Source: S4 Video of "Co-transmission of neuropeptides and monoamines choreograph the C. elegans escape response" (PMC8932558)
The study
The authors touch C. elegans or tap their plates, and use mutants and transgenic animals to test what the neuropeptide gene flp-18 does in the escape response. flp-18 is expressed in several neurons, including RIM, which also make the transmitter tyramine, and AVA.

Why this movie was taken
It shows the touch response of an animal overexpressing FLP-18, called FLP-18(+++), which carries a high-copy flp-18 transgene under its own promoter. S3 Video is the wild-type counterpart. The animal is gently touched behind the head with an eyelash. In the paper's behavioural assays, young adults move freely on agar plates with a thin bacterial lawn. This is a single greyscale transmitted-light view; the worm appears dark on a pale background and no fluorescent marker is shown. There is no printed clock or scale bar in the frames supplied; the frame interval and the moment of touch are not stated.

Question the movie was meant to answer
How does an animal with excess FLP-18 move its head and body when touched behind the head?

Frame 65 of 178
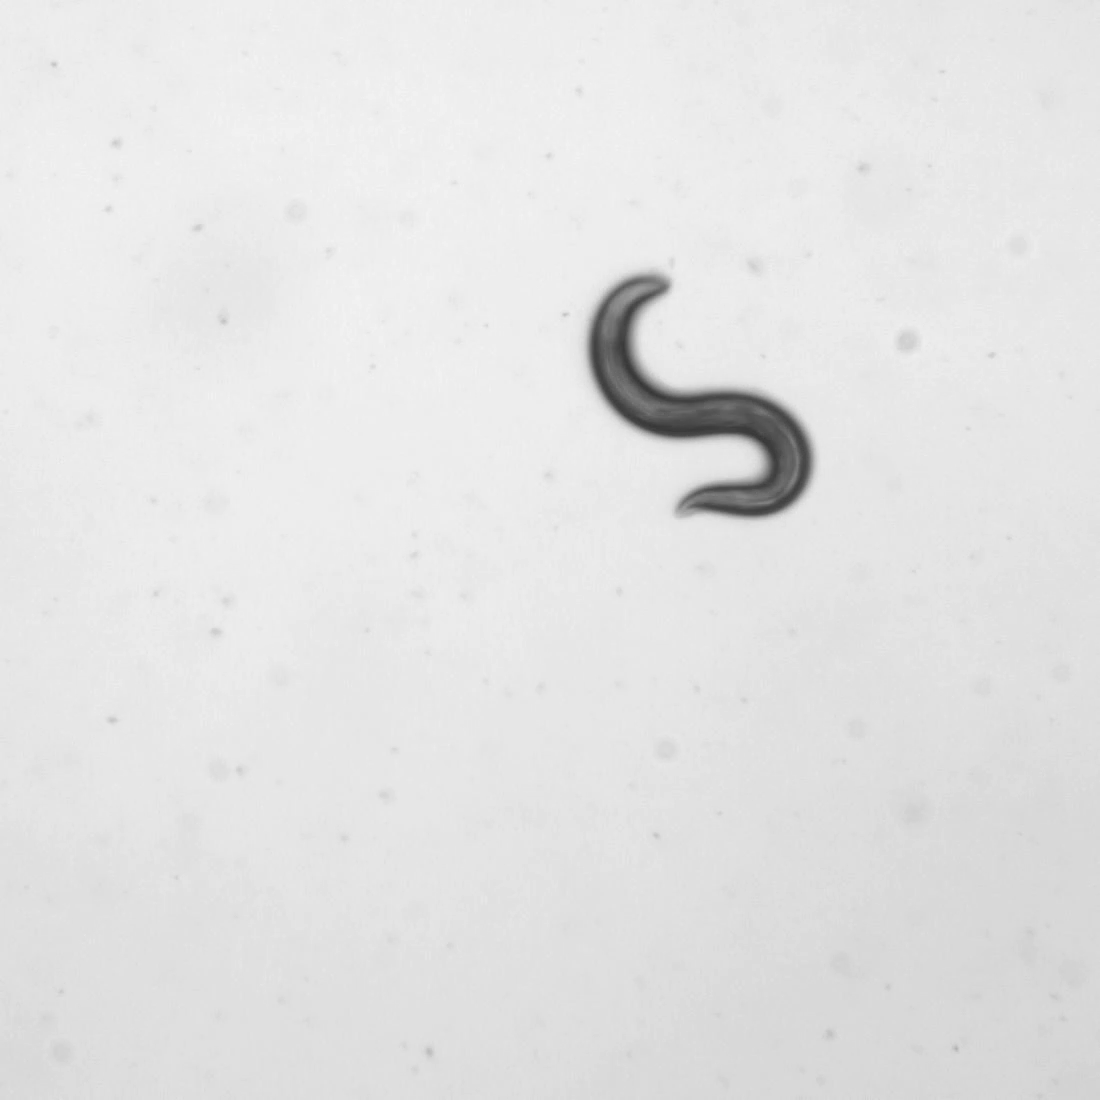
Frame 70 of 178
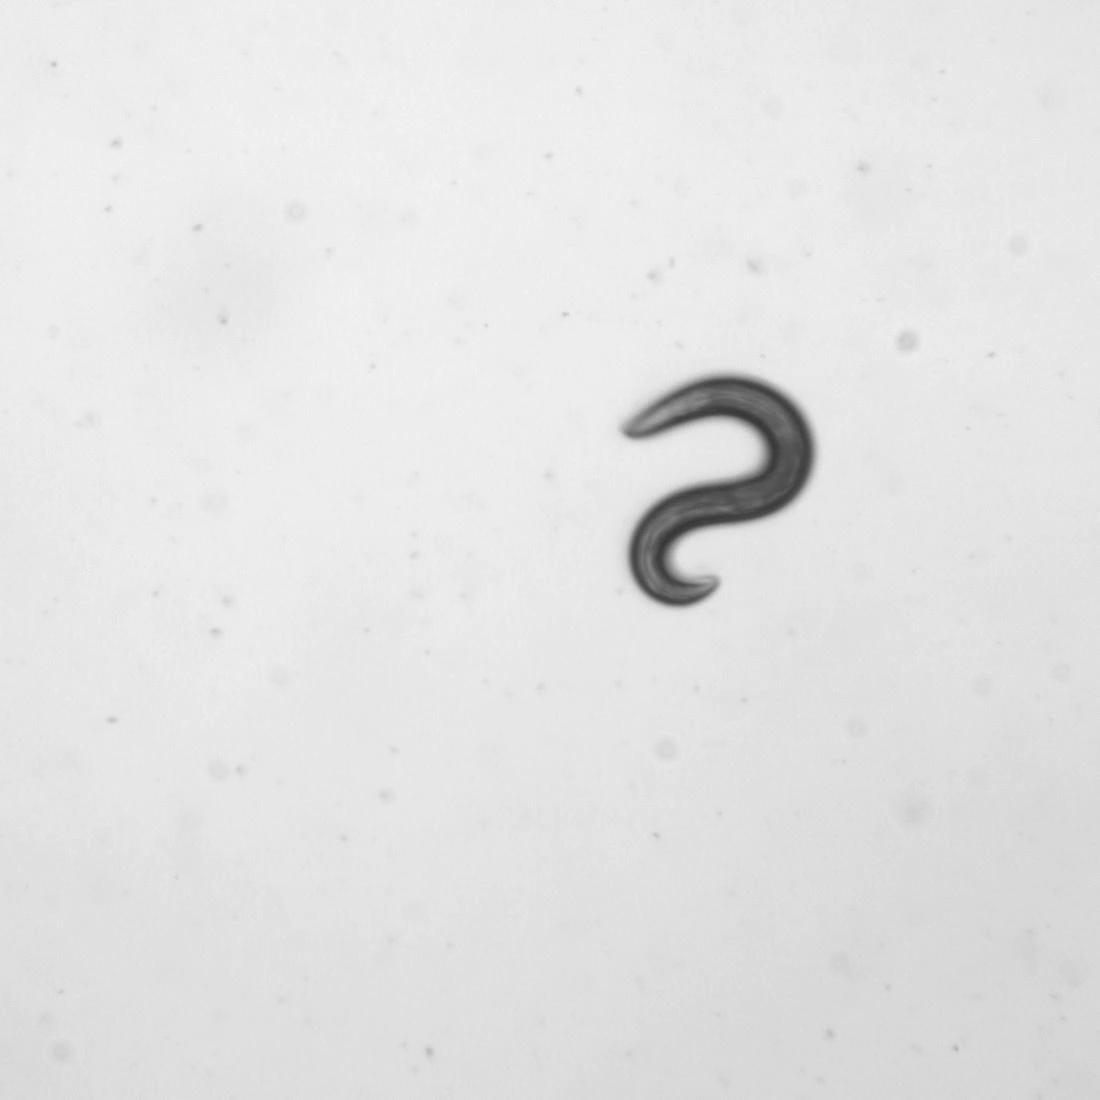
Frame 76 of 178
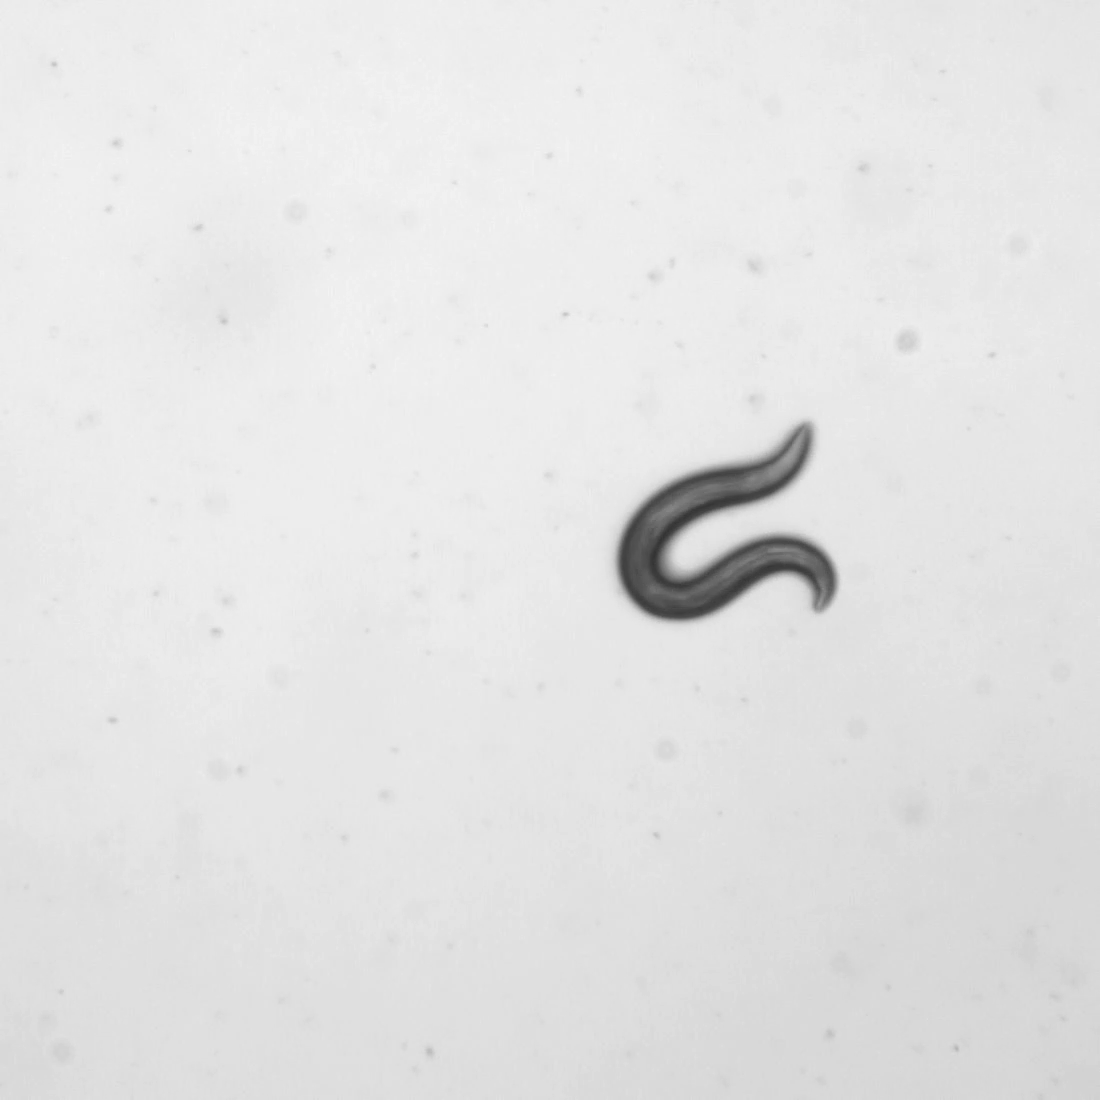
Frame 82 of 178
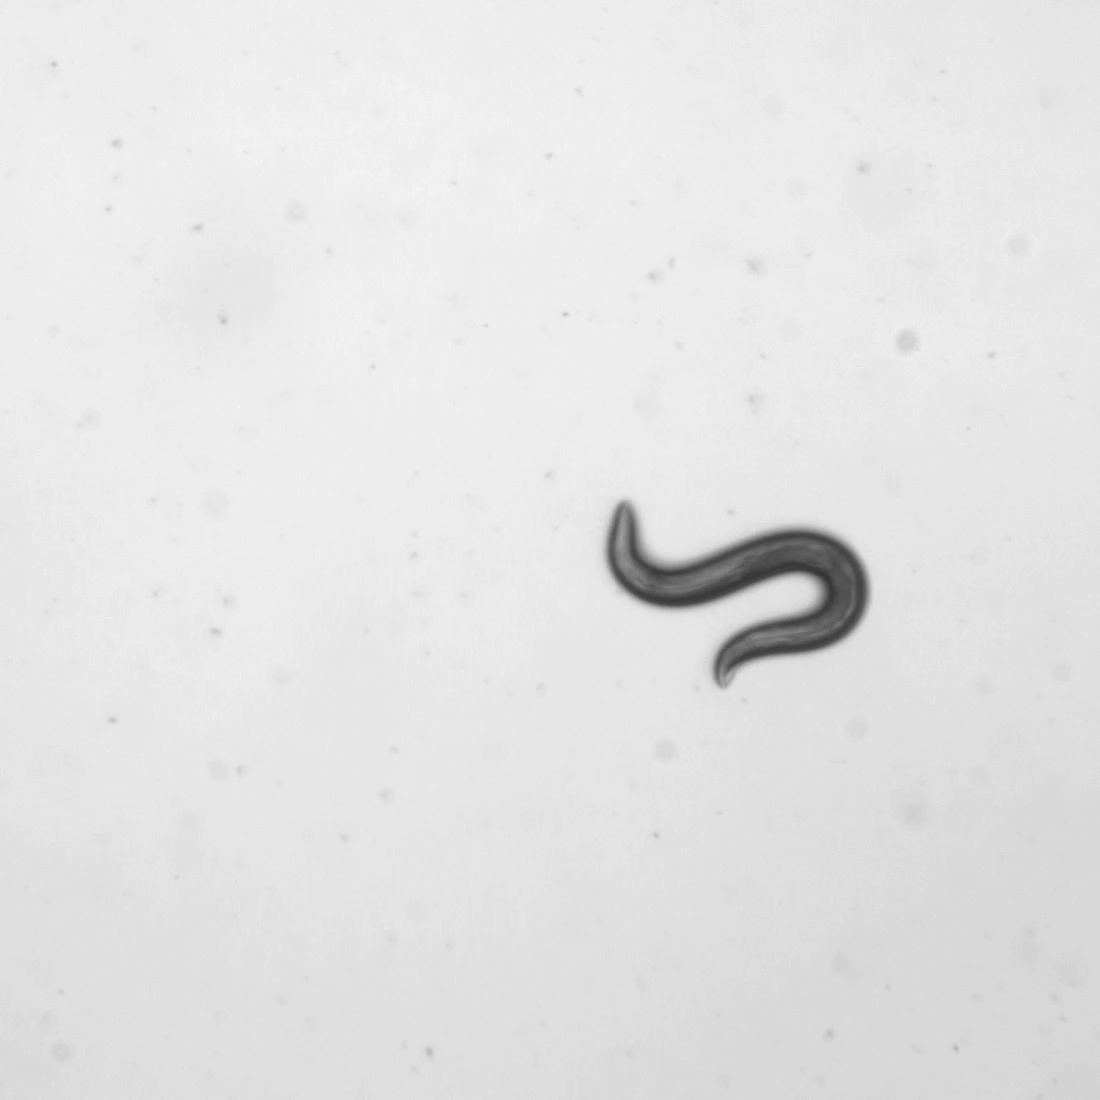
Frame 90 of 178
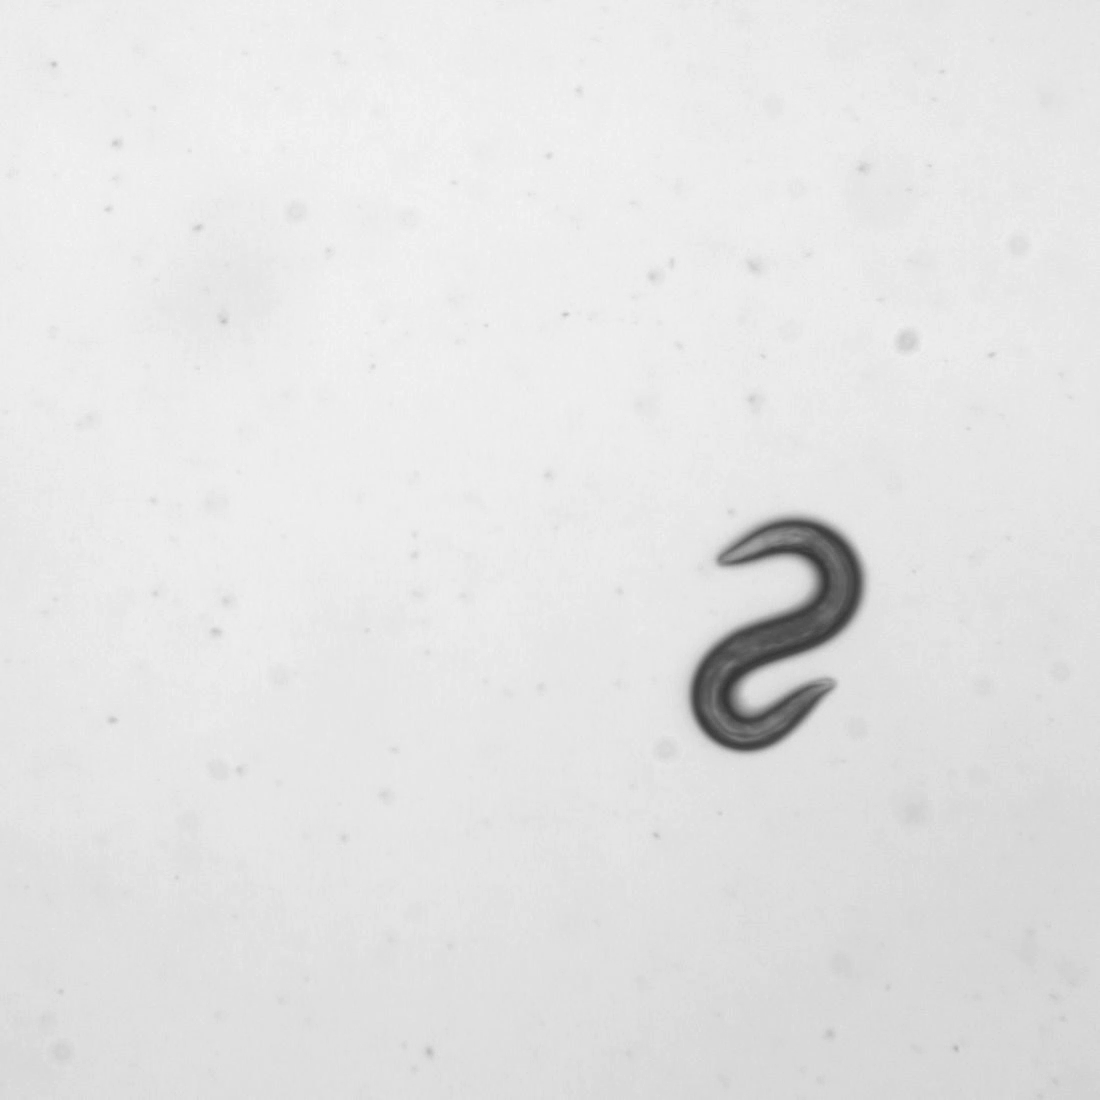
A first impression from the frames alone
The head keeps bending and leaves its own track during the reversal. Seen in the frames: the head is not towed quietly. It curls to about 90 degrees and then uncurls sharply, so that the nose reaches or passes the edge of the path the neck has just vacated (about 64, 75-76, 84, 95, 102-103). The notes also record quick nose flexes, and put the wild-type S3 nose at one smooth bend per half-wave, close to its track. Established: RIM tyramine, through LGC-55, normally relaxes neck muscle during backing. Inference: excess FLP-18 may oppose that suppression by raising neck muscle or head motor neuron excitability. An alternative is that the head is only carrying a very deep body wave. One animal of each kind is compared.

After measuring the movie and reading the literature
Worms with excess FLP-18 keep nosing while backing
A touched worm carrying too much of the neuropeptide FLP-18 keeps swinging its nose off its own track while it backs away, whereas a normal worm's nose stays on its track; the authors report, count and illustrate this themselves.

What cannot be tested here comes first: there is one touched FLP-18(+++) worm and one touched wild-type worm, no second overexpressor, and no recording of neck muscle during backing. The movie can show what the head does, not why.

A normal touched worm backs away with a slack head, so its nose retraces the channel its body has made. In the FLP-18(+++) worm the nose left that track by more than 3% of body length in 16 of 45 reversal frames, up to 8.9%; in wild type in 0 of 19, up to 2.8%. Wild type reaches 4.2% only if its first frame, with almost no track behind it, is kept. Cutting the longer reversal into wild-type-length windows does not change this: 27 of 27 overlapping windows exceed 7%. Raw minimum projections show the nose protruding only in the overexpressor. The first reader's observation holds; the stated bend of about 90 degrees is an underestimate.

The rival, that the head merely rides a very deep wave, is not fully removed. The excursions come about once per half-wave, wild type shows small ones at the same phase and also on the outside, and extra head turning points exist only at small thresholds (14 against 3 at 10 degrees in unequal runs; 5 against 2 at 40 degrees). Mid-body bending predicts the head as well as 97% in some windows. Against it, the wave is only 1.3 times deeper while the excursion is three times larger, and neck-to-head coupling stays below wild type in every window. I read this as real nose movement, enlarged and timed by the deep wave.

All of it is in the source paper. The S4 legend states the failure to suppress head movements. S3 Fig is the same projection, with arrows on the nose, apparently from these movies. Fig 3E gives about 32% of FLP-18(+++) animals suppressing against about 92% of wild type, with the flp-18 null normal. Untouched overexpressors also forage faster (Fig 2C). Loss of npr-5 restores suppression, NPR-5 is strong in head and neck muscle, and muscle calcium rises through npr-5 and egl-30. The authors themselves propose that FLP-18 opposes tyramine's inhibition of neck muscle, resting on LGC-55 work. That mechanism has genetic support, but the neck as its site remains inferred, and neurons are not excluded.

Nothing biological is left as new beyond a hint of phase-locking in one animal, which may be geometry. Interest is low.

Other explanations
1. The head only carries a deep body wave. For: the large excursions come about once per half-wave; neck bend predicts 84% of head-bend variance; wild type shows small deviations at the same phase and also on the outside of the bend, 7 of 7, so outward direction does not prove active movement; in some 21-frame windows mid-body predicts up to 97% of head bend, near wild type's 98%; extra turning points vanish at 40 degrees. Against: mid-bend amplitude is only about 1.3 times wild type but the excursion is about 3 times; the wave reaches the neck equally well in both (93% and 95%) but predicts the head less well overall (68% against 98%); neck-to-head is 83-94% in 27 of 27 windows, below wild type's 96%; small flexes have no neck counterpart. Sole cause about 12%; contributor to phase and size about 75%. A shallow-wave FLP-18(+++) animal or a deep-wave control with normal head suppression would settle it; none is supplied. 2. FLP-18 acts on head motor neurons or other neurons. NPR-5::GFP is in a few head neurons; about 25%, not excluded. 3. Different plates or eyelash contact: plates look different, but the eyelash is gone by frame 61 and excursions go on to 103; about 3%. 4. Nose segmentation error: large excursions are visible in raw frames and projections; below 2% for those, but some small turning points may be noise.

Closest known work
PMC8932558 (source; opened): same observation, same genotype, apparently the same movie, same interpretation; only the measurement (track distance instead of scoring by eye) differs, so no biological claim is left as new. Nearest other paper opened: PMC4562599 (passages): tyramine/LGC-55 relaxes neck muscle and RMD/SMD; lgc-55 mutants keep moving the head in tyramine, and a cation version gives hypercontracted neck and ratchety backing; differs in altering the channel, not FLP-18. PMC5965667 (passages opened): FLP-18 shortens or lengthens reversals through NPR-4/NPR-1; no head oscillation in the passages found. PMC3614513, PMC8570696, PMC6062986: not opened, abstract openings only.

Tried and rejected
Outward excursions as proof of active movement: dropped, wild-type deviations are outward too. 'Three times as many head turns': narrowed, about twice per frame at 10 degrees and none in excess at 40 degrees. Much weaker mid-body coupling: narrowed, windows range 67-97%. S1/S2 as repeats: no touch, several worms. Midline artefact: projections need no midline. Repeated frames: none. Checks gave no usable measurement.

